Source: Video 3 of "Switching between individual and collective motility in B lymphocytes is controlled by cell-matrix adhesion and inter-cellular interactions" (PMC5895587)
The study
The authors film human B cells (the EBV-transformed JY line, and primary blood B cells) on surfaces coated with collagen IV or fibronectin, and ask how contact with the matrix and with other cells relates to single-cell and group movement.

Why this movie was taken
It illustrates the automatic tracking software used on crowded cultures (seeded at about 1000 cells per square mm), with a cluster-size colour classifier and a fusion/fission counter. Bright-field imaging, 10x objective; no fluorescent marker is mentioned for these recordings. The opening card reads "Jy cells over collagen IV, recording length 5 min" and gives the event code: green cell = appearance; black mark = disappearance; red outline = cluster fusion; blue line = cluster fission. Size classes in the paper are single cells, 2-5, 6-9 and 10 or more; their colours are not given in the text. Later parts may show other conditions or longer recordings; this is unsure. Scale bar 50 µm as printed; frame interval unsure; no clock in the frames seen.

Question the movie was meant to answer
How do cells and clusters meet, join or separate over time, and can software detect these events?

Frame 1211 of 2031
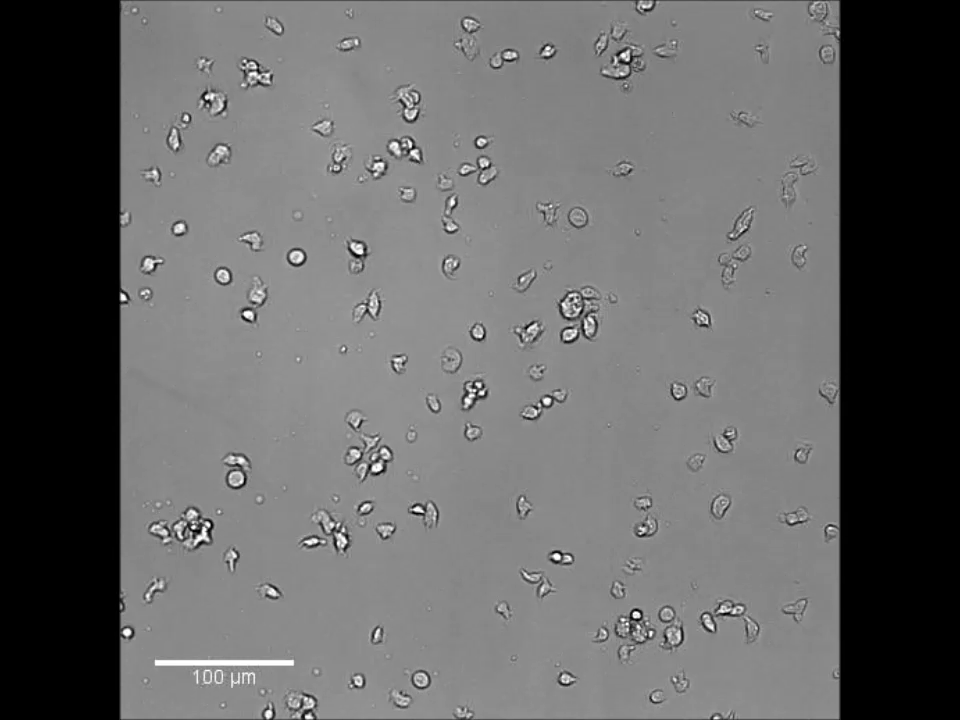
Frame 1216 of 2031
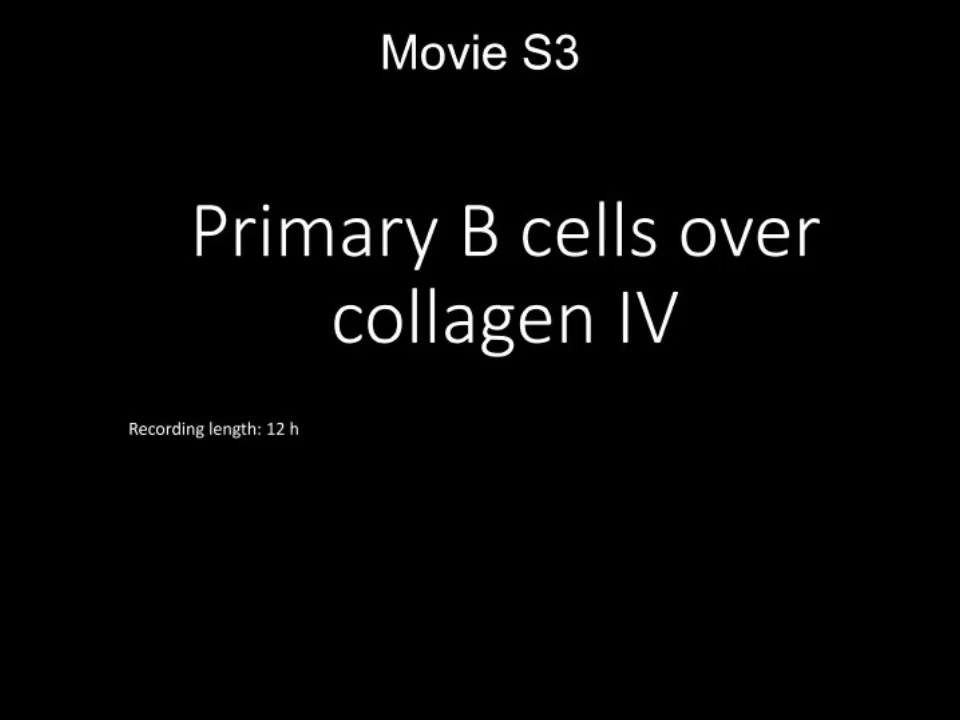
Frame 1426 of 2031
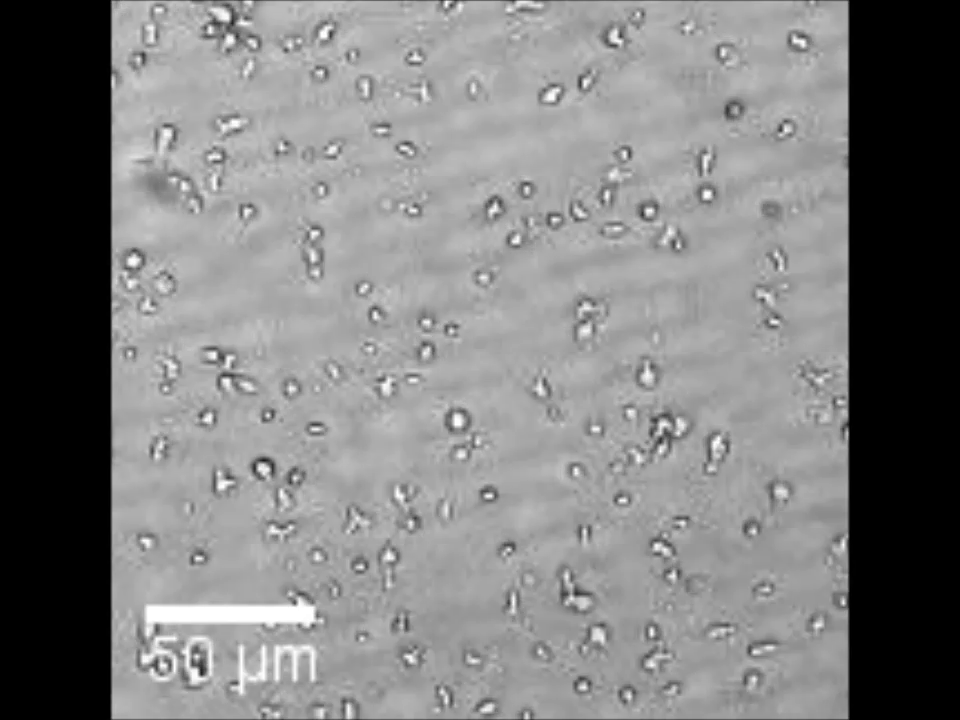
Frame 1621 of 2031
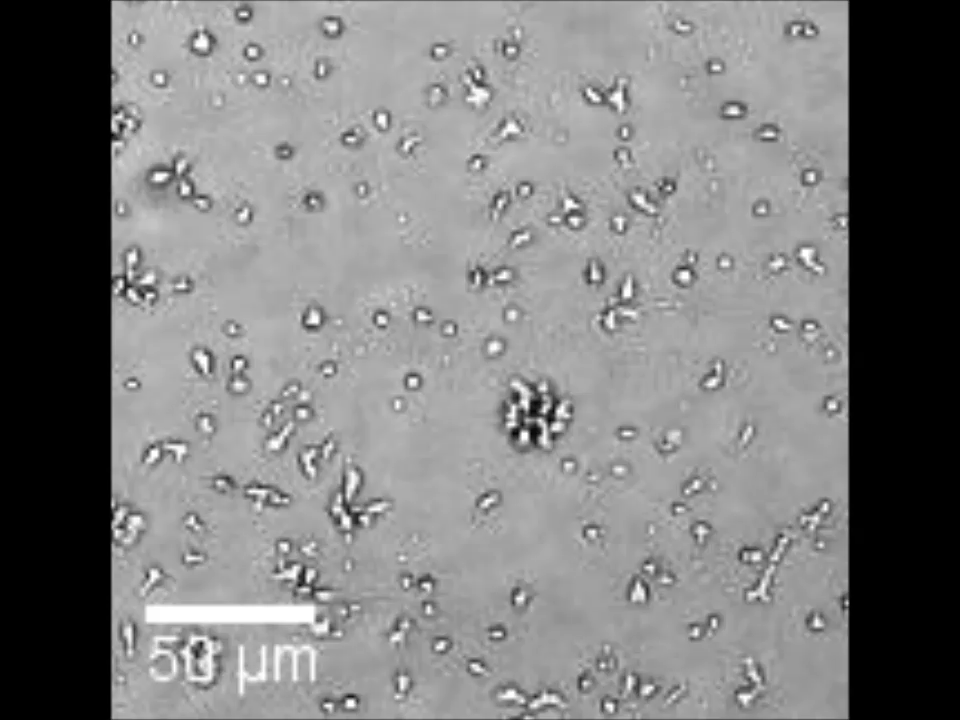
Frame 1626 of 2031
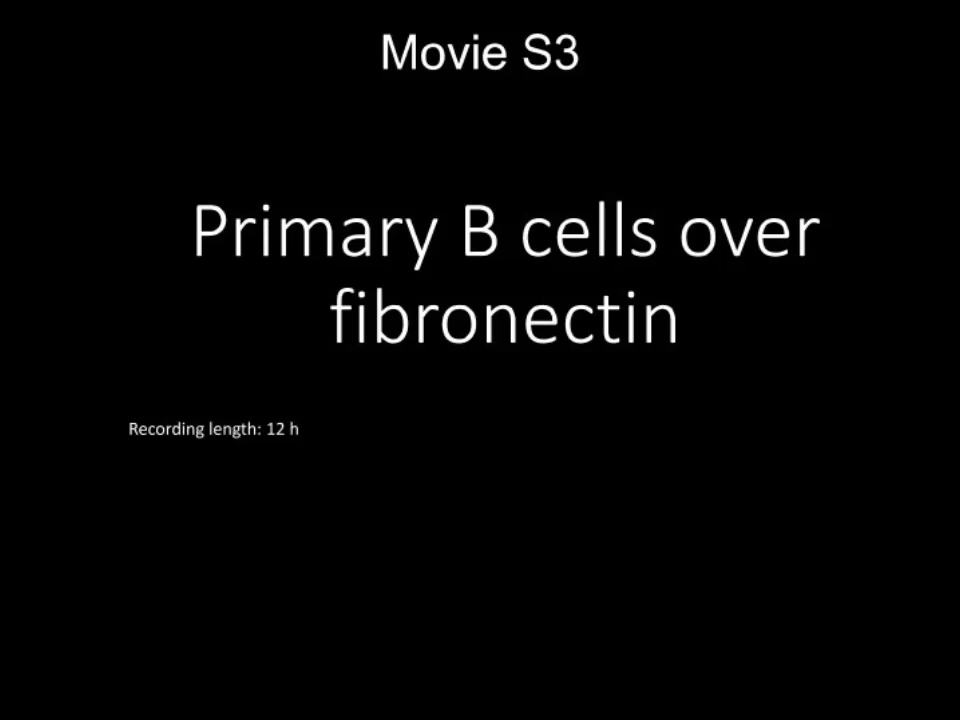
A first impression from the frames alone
A primary B-cell cluster travels in a stop-and-go pattern and ends with a near reversal of direction. Seen: the cluster starts right of centre, moves toward the lower middle by frame 1567, then lies about 50 µm away, back up the field, at frame 1621. Many nearby single cells hold their positions, so steady fluid flow is an unlikely cause. Known: lymphocyte clusters can migrate collectively in chemokine gradients, but no gradient is mentioned here. Inference: the cluster may switch between an unpolarised resting state and a polarised travelling state, or a few leader cells may drag it and a new leader may reset the direction. Movement of a group whose net pull should average out, with long pauses, is not explained by the background. The study does consider group movement, so it may not be new to the authors.

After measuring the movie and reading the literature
One B-cell cluster drifts, parks, then runs back
In one 12-hour film, one clump of primary human B cells on collagen IV crept across the field for about 4.5 hours, stayed put for about 3.6 hours, then travelled a similar distance back up the field in about 72 minutes; why it paused and turned was not tested.

First, the limits. This is one cluster in one field; of ten cluster tracks long enough to judge, one shows the sequence. Cell-by-cell tracking, contact imaging and full frame rate were not available, so the cause of the pause and turn is untested.

What is seen is clear. Primary B cells on collagen IV gather into radial clumps, and one of them crept down-left for about 4.5 hours (49.5 µm net), stayed for 3.6 hours within a patch (6.7 µm net), then went 56 µm up the field in 72 minutes, about 143° from its first heading. Close views show one coherent clump in the sampled frames of the return, with nothing left behind. Field drift was negligible.

Is it more than uneven wandering? A simple random walk rarely gives such a pause and run. A fairer comparison that keeps the cluster's own steps finds it only mildly rare, p about 0.004 to 0.06 depending on choices made after seeing the track. Several results go against distinct resting and travelling states: speeds form one population, steps carry no direction memory, overall spreading is roughly linear, and opposed moves occur in most tracks, parked ones included. I therefore favour ordinary cohesive wandering over a switch. A leader cell is neither shown nor excluded.

Flow deserves a fair hearing. The still neighbours were selected for being still. Using all detected cells, four of the five gaps in the run show no significant shared motion, but the largest step shows a small excess of cells displaced the same way, less than dragging 10% of cells would give. General flow is unlikely; a local push on loose cells remains possible.

The other movies opened did not test the pattern. The authors already report that collagen IV clusters keep moving whatever their size and attribute it to cooperation, and show winding cluster tracks in a gradient. Their size map appears to show this clump at its end point. Alternating running and slow rotating modes are known for border-cell clusters, in a paper that likens them to an earlier in vitro study. What remains is a single long path of a primary-cell cluster: a modest case of a known kind. Cell size and density suggest the printed bar may be about twofold off, so distances are provisional.

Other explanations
1) Discrete resting/travelling states through balanced pulls or a leader change, about 20%. For: pause MSD plateau, compact radial cluster. Against: unimodal speeds, no memory; no leader or polarity visible; n=1.
2) Temporary pinning or adhesion then release, about 13%. For: another cluster in the field stays by dark debris for 12 h. Against: nothing visible at the parking site. Untested.
3) Local flow or a push on a loosely attached cluster, about 10%. For: the one-gap excess of like-moving cells at the biggest step. Against: 4 of 5 gaps show none, drift near zero, first leg slow.
4) Chemical cue from neighbours, change in size or membership (fusion near 1529; footprint roughly 350 to 500 µm2), about 6%. Untested.
5) Cluster replacement or stage shift, about 1%. Against: checks.

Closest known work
Nearest opened: PMC5895587 (source): same film; cluster motility and cooperation on collagen IV are known. Left as new: one long (about 10 h) primary-cluster path with a pause and a turn.
PMC5382290 (opened): Drosophila border-cell clusters alternate running and slow rotating modes, called very similar to in vitro work it cites as Malet-Engra et al. 2015. Same: a cluster alternating fast and low-displacement phases. Differs: tissue and cell-level tracking; rotation was not measured here.
PMC12077783 (opened): model of cluster motion by stochastic cells; the returned passages have no pauses or reversals.
From memory, not opened (PMC6135545 refused): Copenhagen et al. 2018 on running, rotating and random lymphocyte clusters, a lead only.

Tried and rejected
Stage drift, duplicate or spliced frames, cluster replacement. First automatic track jumped to the lower border after 1601 and was reseeded. Two-component speed mixture not favoured. My earlier reliance on the Brownian null was weakened by the step-preserving null. My earlier use of static neighbours against flow was weakened by selection bias and replaced by checks. Fibronectin candidate rejected as a probable track swap; JY tracks are at most 20 steps. Cell-size comparison with S7 failed to calibrate the bar.

